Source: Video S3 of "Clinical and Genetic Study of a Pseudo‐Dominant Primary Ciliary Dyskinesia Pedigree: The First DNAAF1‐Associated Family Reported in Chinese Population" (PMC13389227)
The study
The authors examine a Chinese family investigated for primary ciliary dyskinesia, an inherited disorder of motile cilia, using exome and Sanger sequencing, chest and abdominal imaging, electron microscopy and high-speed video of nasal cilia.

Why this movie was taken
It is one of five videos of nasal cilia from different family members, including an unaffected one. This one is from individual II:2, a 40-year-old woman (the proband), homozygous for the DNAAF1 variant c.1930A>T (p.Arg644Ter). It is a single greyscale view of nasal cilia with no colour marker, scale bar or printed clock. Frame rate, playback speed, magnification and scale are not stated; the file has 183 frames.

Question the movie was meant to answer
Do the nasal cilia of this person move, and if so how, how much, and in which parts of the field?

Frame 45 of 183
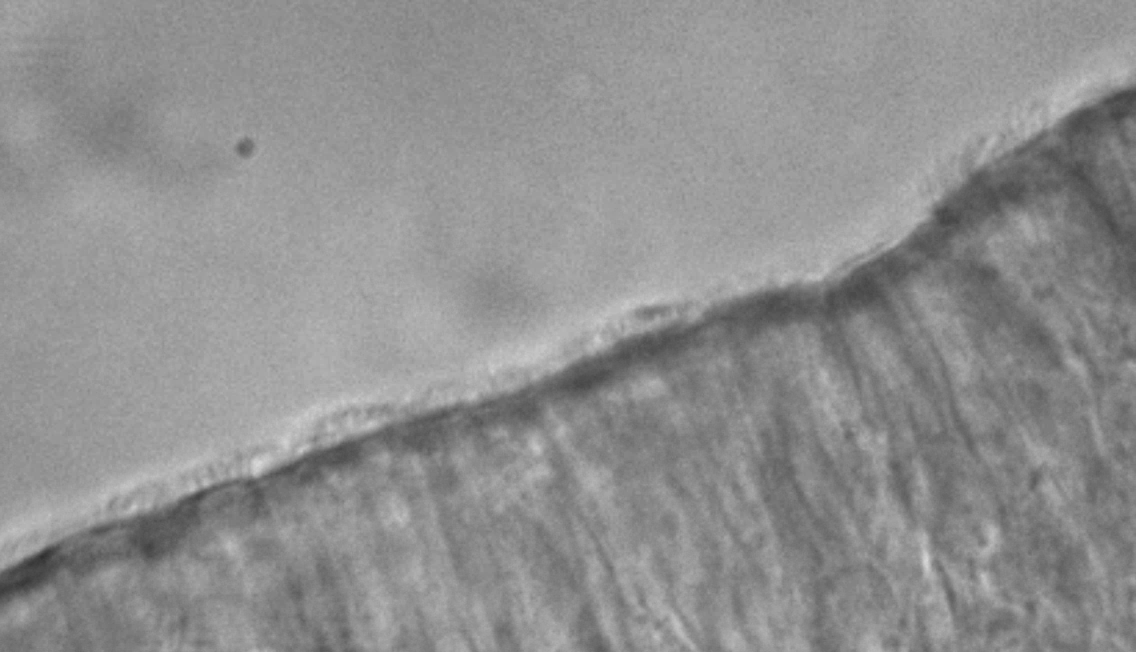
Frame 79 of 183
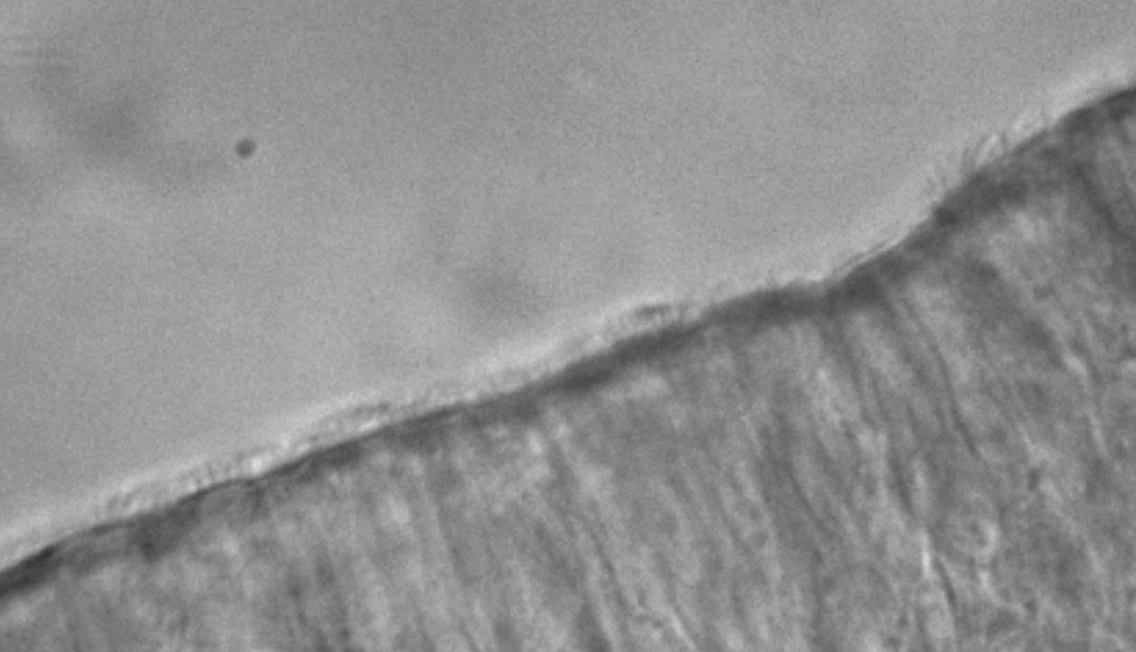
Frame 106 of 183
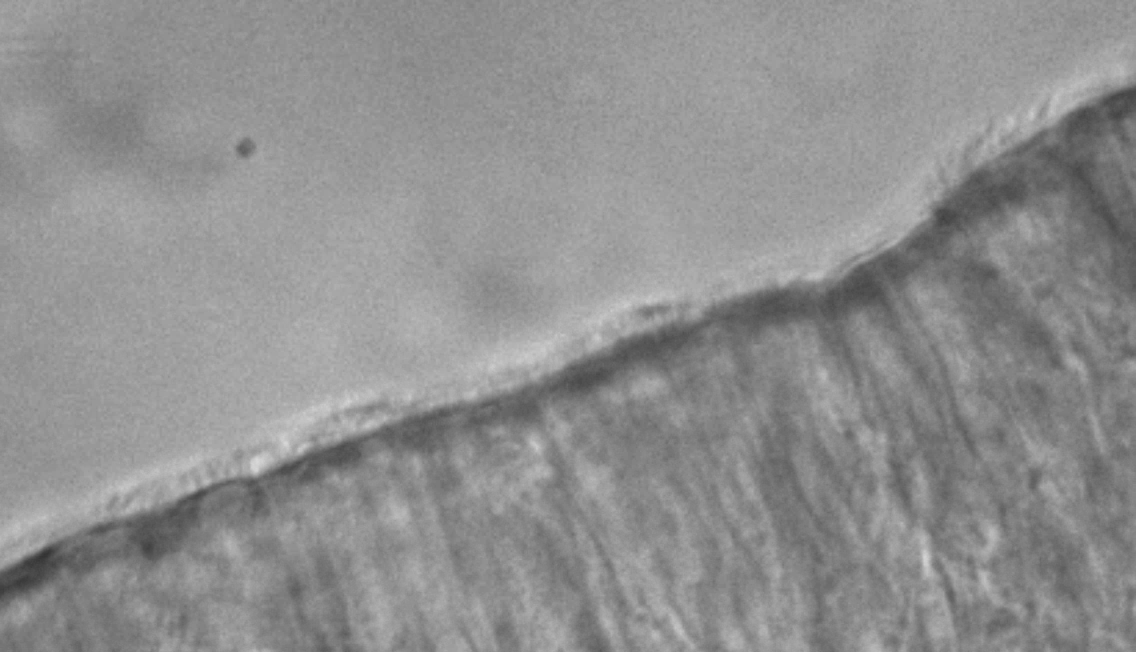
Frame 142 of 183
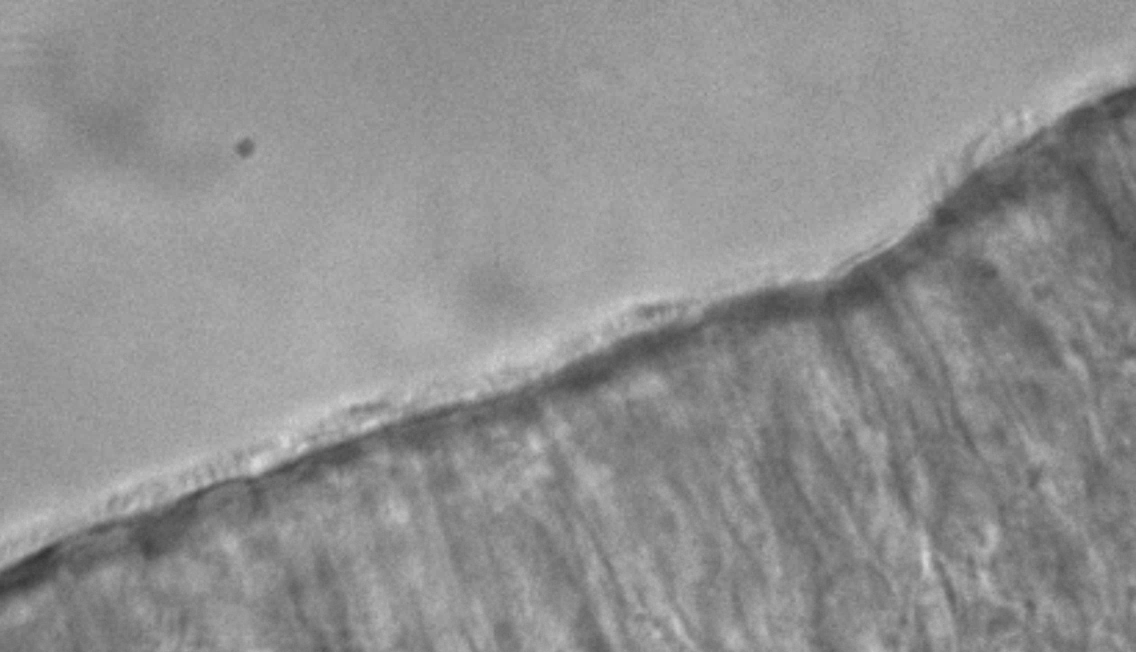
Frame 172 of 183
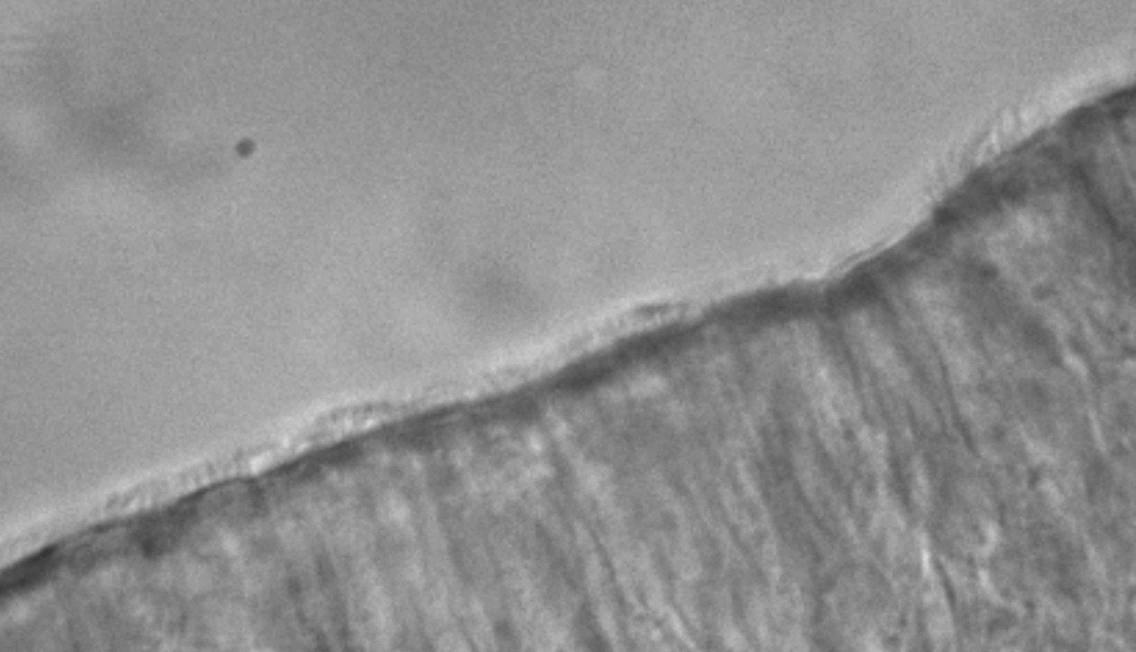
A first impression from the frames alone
The weak spell looks like a shared phase slip, with each end shifting about half a cycle in opposite directions. The notes put patch tufts near frames 49, 61, 72 and 85, then 116, 128, 140, 152, 165 and about 177, so the period is near 12 frames on both sides. The gap from 85 to 116 is about 31 frames, or roughly 2.5 periods, so the patch does not resume on its old clock. The end-to-end delay nevertheless comes back to nearly its earlier value. If the dip-side end gained one whole cycle on the far end, a half-cycle offset in the patch mean suggests the slip was shared: one end ran about three cycles while the other ran about two. Two mutually coupled ciliary oscillators would behave this way. A driven follower or a pause through fatigue would not predict it. The kymograph agrees in showing faint, disordered streaks only around this interval. The shared slip is inference from noted timings for one event.

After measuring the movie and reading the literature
Two halves of a cilia patch keep different rhythms
In one beating patch of nasal cilia from a woman with DNAAF1 ciliary disease, the two ends beat at rates about 11% apart, so in one recorded episode one end gained almost a whole beat on the other while the middle weakened; whether the two ends influence each other cannot be told from this movie.

What went against any simple account comes first. Two steady rhythms fitted outside the weak spell predict only about a quarter of the variance inside it, and simulated pairs, coupled or uncoupled, do much better. Something else, probably wander in a weak beat, is also present. There is one event, in one of two beating patches, in one movie.

The count is nevertheless sound. The source caption says that only a few cilia move sluggishly; two small patches do beat. The first reader's frame list matches the left patch. Between frames 60 and 140 its left end makes 6.1 beats and its right end 6.95, whatever filter or pixel subset is used. Both ends keep moving, and drift or splices do not explain it.

The proposed mechanism is not supported. Chosen by position alone, the left end beats every 12.6 frames and the right every 11.3-11.4, both before and after the weak spell. The ends are therefore not locked with a slip between: allowing one shared rate and a free jump leaves 29% unexplained, against 18% for two rates. The opposite half-cycle shifts appear because both ends were compared with a 12.2-frame clock that lies between them. Against its own clock each end was delayed, by 0.27 and 0.15 cycle, in the same direction. Two constant rhythms with overlapping images also give a weak middle at frame 104, as seen, though too deep a dip. The drift is uneven: the left end slows at frames 70-90, and the right end's amplitude halves. Weak coupling or random wander would both allow the uneven drift; strong coupling would not. Coupling is therefore untested rather than disproved.

In the healthy carrier's movie, the same windowed counting finds nearly equal counts along 5 of 6 patches; the sixth differs only where coherence is low. The brother's movie has one mostly coherent patch without a gain and several too incoherent to judge; the two sons show no rhythm. With one patient patch, no link to DNAAF1 can be claimed, and that the groups are two cells is inference.

The paper plots nothing of this. The nearest work is Volvox, where defects between groups of different rate give the same double-peaked spectrum; zebrafish nose shows patches of different rate. DNAAF1 cilia are described as static elsewhere. What is left as new is a single, modest instance.

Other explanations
1. Mutually coupled oscillators, shared opposite slip (first reader). FOR: uneven drift; weak Adler coupling (0.01 rad/frame) gives a non-linearity of 0.039, equal to the data. AGAINST: no coupling with slight phase noise gives 0.031 (5-95% 0.021-0.062), including the data; coupling of 0.04 gives 0.108 or more at most noise levels; held-out prediction is no better than without coupling; a locked-slip-locked description fits worse (29% vs 18%); both ends delay, so the shifts are not opposite against their own clocks. Weak coupling stays possible: 0.18.
2. Transient slowing or waveform change as the main cause, with the rate difference secondary. FOR: left slows at frames 70-90; amplitude of the right end halves; both ends delay; failed held-out test. AGAINST: end rates differ before and after. 0.2.
3. One common clock or driven follower: counts differ by 0.85. About 0.01.
4. Fatigue pause with both ends stopping: motion continues. Under 0.01.
5. Drift, focus or file artefact; filter and pixel choice, a check. About 0.01.

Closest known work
Nearest: PMC4528573 (opened, passages), Volvox: recurrent phase defects between groups of cells with different rates; the region between has a double-peaked spectrum. Same: two rates, double peak between, a defect in the middle. Differs: alga, many defects, modelled with hydrodynamic coupling.
PMC9940908 (opened, passages), zebrafish nose: beat rate organised in patches, cilia of one cell similar. Same: neighbouring regions with different rates. Differs: healthy fish, no single slip followed.
PMC3973360 (opened, passages), Chlamydomonas: slips between two weakly coupled flagella that are otherwise locked. Differs: no locked stretch here.
PMC6097603 (opened, passages): phase slips in chains of model cilia.
PMC5886296 (opened, passages), DNAAF1 patients: static cilia in the cases described. Differs: here two patches beat.
PMC10394421 (opened, passages): beat-frequency mapping of cultures; no slips in the passages read.
What is left as new: one described instance in residual human DNAAF1 beating.

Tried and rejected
Right-hand patch as the subject: incoherent. One tone: 52% unexplained. Locked-slip-locked with one shared frequency: 29% vs 18% for two tones. Three and four tones: 17% and 12.5%, no clear biological reading. Adler simulations: strong coupling disfavoured, weak not separable from none. Held-out prediction: failed for the two-tone model, and no simulated coupling or noise level reproduced the low score. Earlier wording "no coupling is needed" and "local periods are the same" was narrowed because of checks. Control movie run with the same windowed counting: no gain in coherent patches. Searches for slips or rate mismatch in human airway or PCD cilia: no direct match.

